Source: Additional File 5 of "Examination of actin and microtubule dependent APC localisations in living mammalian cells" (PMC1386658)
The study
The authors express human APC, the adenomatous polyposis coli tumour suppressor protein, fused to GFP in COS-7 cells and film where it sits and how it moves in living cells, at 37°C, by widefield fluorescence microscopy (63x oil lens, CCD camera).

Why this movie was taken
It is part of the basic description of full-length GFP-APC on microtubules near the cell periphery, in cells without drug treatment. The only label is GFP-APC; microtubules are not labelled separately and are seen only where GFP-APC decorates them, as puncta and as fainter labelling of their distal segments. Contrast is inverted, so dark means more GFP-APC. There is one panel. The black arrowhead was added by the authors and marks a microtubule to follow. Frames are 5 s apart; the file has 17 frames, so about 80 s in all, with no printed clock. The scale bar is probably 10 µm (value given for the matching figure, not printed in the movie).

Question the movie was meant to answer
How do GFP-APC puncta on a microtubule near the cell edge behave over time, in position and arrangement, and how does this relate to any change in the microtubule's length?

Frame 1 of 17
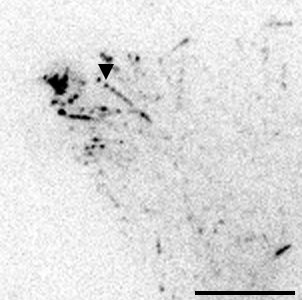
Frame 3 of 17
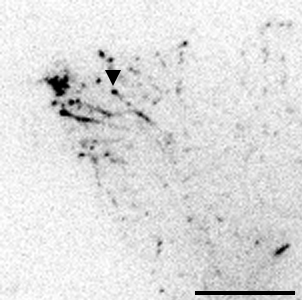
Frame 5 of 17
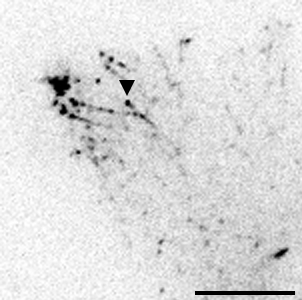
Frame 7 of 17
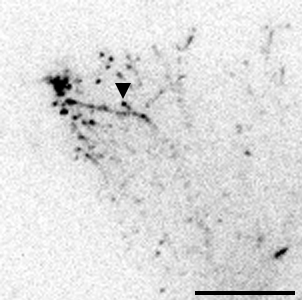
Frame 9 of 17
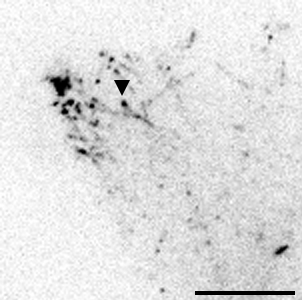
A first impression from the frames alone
APC condenses into one dense punctum on receding ends, on up to three tracks. Seen: the marked end's two puncta merge as it draws back. A beaded row below the accumulation becomes one dense spot between frames 14 and 15, farther inward than its old outer end. The lowest punctum moves inward about 1 µm over frames 15-17 and stays dense at the head of a fainter tail. Inference: a shortening end may sweep up lattice-bound APC and carry it. Established knowledge: some mitotic couplers follow depolymerising ends, whereas EB1 generally leaves them. The repetition makes this more than a one-off, but true ends are not labelled.

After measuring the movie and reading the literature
APC gathers at a shrinking microtubule's tip
On one microtubule that drew back from the cell edge, separate spots of the tumour suppressor APC gathered into a single bright spot at its tip; the paper's authors already describe this for this same movie, and neither of the two extra examples proposed here holds up as an example of gathering on a receding end.

Gathering of APC on a receding end holds for 1 of the 3 tracks claimed, and the paper already reports that one. Two needed tests cannot be run: without tubulin labelling the spot cannot be shown to be the microtubule's end, and clipped pixels prevent weighing the gain against length lost after frame 2.

APC, a tumour suppressor that binds microtubules, might be expected only on growing ends. Here it also stays on an end that appears to draw back. In frame 1 the marked microtubule carries an outer spot, a second bead just behind it and a fainter labelled stretch. Five seconds later there is one dense spot, which moves inward about 2.8 µm by frame 5, waits until frame 9, then travels back out. Label outward of the spot falls to background. Tip signal doubles between frames 1 and 2 while the sum along the track stays the same, which fits rearrangement. The sum then falls by 36% by frame 5. Clipping or geometry may explain that, but it does not support a conserved sweep. During regrowth the spot spreads into beads and later becomes dense again at the edge.

The other two tracks fail as examples. In the row below the accumulation three beads become one spot, but it sits where the inner bead already was, a third of the signal is gone, and another filament lies close by. The lowest spot moves inward about 1 µm with flat signal: carried, not condensed.

In other movies 1 of 3 hand-tracked receding puncta brightens. The one in Additional File 2 gains about 2.5-fold, yet the sum along its track more than halves. Those in Additional Files 3 and 4 fade or leave part behind, in line with the partial deposition the authors describe. Additional File 1 is too crowded, and an automatic census did not list known cases, so it counts for nothing.

The best reading, about 0.7 for the marked track alone, is that a shrinking end holds APC and gathers what lies nearby. Merging and retreat are seen; cause and mechanism are untested. Motor transport and bending stay open.

The paper states for this movie that separate puncta are swept up into one tip structure during shrinkage and re-separate on regrowth; Figure 4 Q-T shows the field. PMC11617872 later reports APC on depolymerising ends in cells and in vitro. Only a measurement and a corrected count are added.

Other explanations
1. Motor transport of an APC particle along an intact microtubule. For: no tubulin label, speed does not exclude it. Against: visible label outward of the spot falls to background, though unlabelled lattice could remain. About 0.1.
2. Bending or sideways movement of the filament. For: it meets another filament in frames 5-9. Against: beads merge along one line in frames 1-2. About 0.1.
3. Recruitment from the cytosol as main source of the gain. For: clipping hides later balance; the summed signal is not conserved after frame 2. Against: unchanged sum from frame 1 to 2. About 0.1.
4. Row below the accumulation: outer beads leave or fade while the inner stays, with a neighbouring filament overlapping. For: 34% loss, no displacement. About 0.6.
5. Lowest punctum: carriage of an existing cluster without gathering. For: flat signal. About 0.7.

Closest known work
PMC1386658 (opened; source): same movie, same statement for the marked track. Left as new: only an intensity and mass-balance measurement and the rejection of two extra examples, which is not a new biological finding.
PMC11617872 (opened, passages; nearest other paper): APC often tracks both polymerising and depolymerising ends in LLC-PK1 cells; GFP-APC-short at 5 nM and above, with tubulin alone, accumulates on shrinking but not growing ends. Same: APC on shrinking ends. Differs: no beads-to-spot account in the passages read. It cites Kita et al. 2006 and Baumann et al. 2022 for this property; neither was found by search, so not opened.
PMC5940359 (abstract only): multivalent NDC80 tracks shortening ends; a parallel in another protein.

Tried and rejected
Tip signal against length lost, frames 1-5: unusable after frame 2, pixels clip. Conserved sweep over the whole retreat: not supported, sum falls 36%. Row below the accumulation as a receding end: no displacement, 34% loss. Lowest punctum as condensing: flat. Intensity gain alone as proof: 2.1-fold against a 95th percentile of 2.05. Drift and bleaching in this movie: excluded by the stationary punctum. Automatic census of moving spots in five movies: did not list known cases, discarded. Additional File 1: too crowded to hand-track.

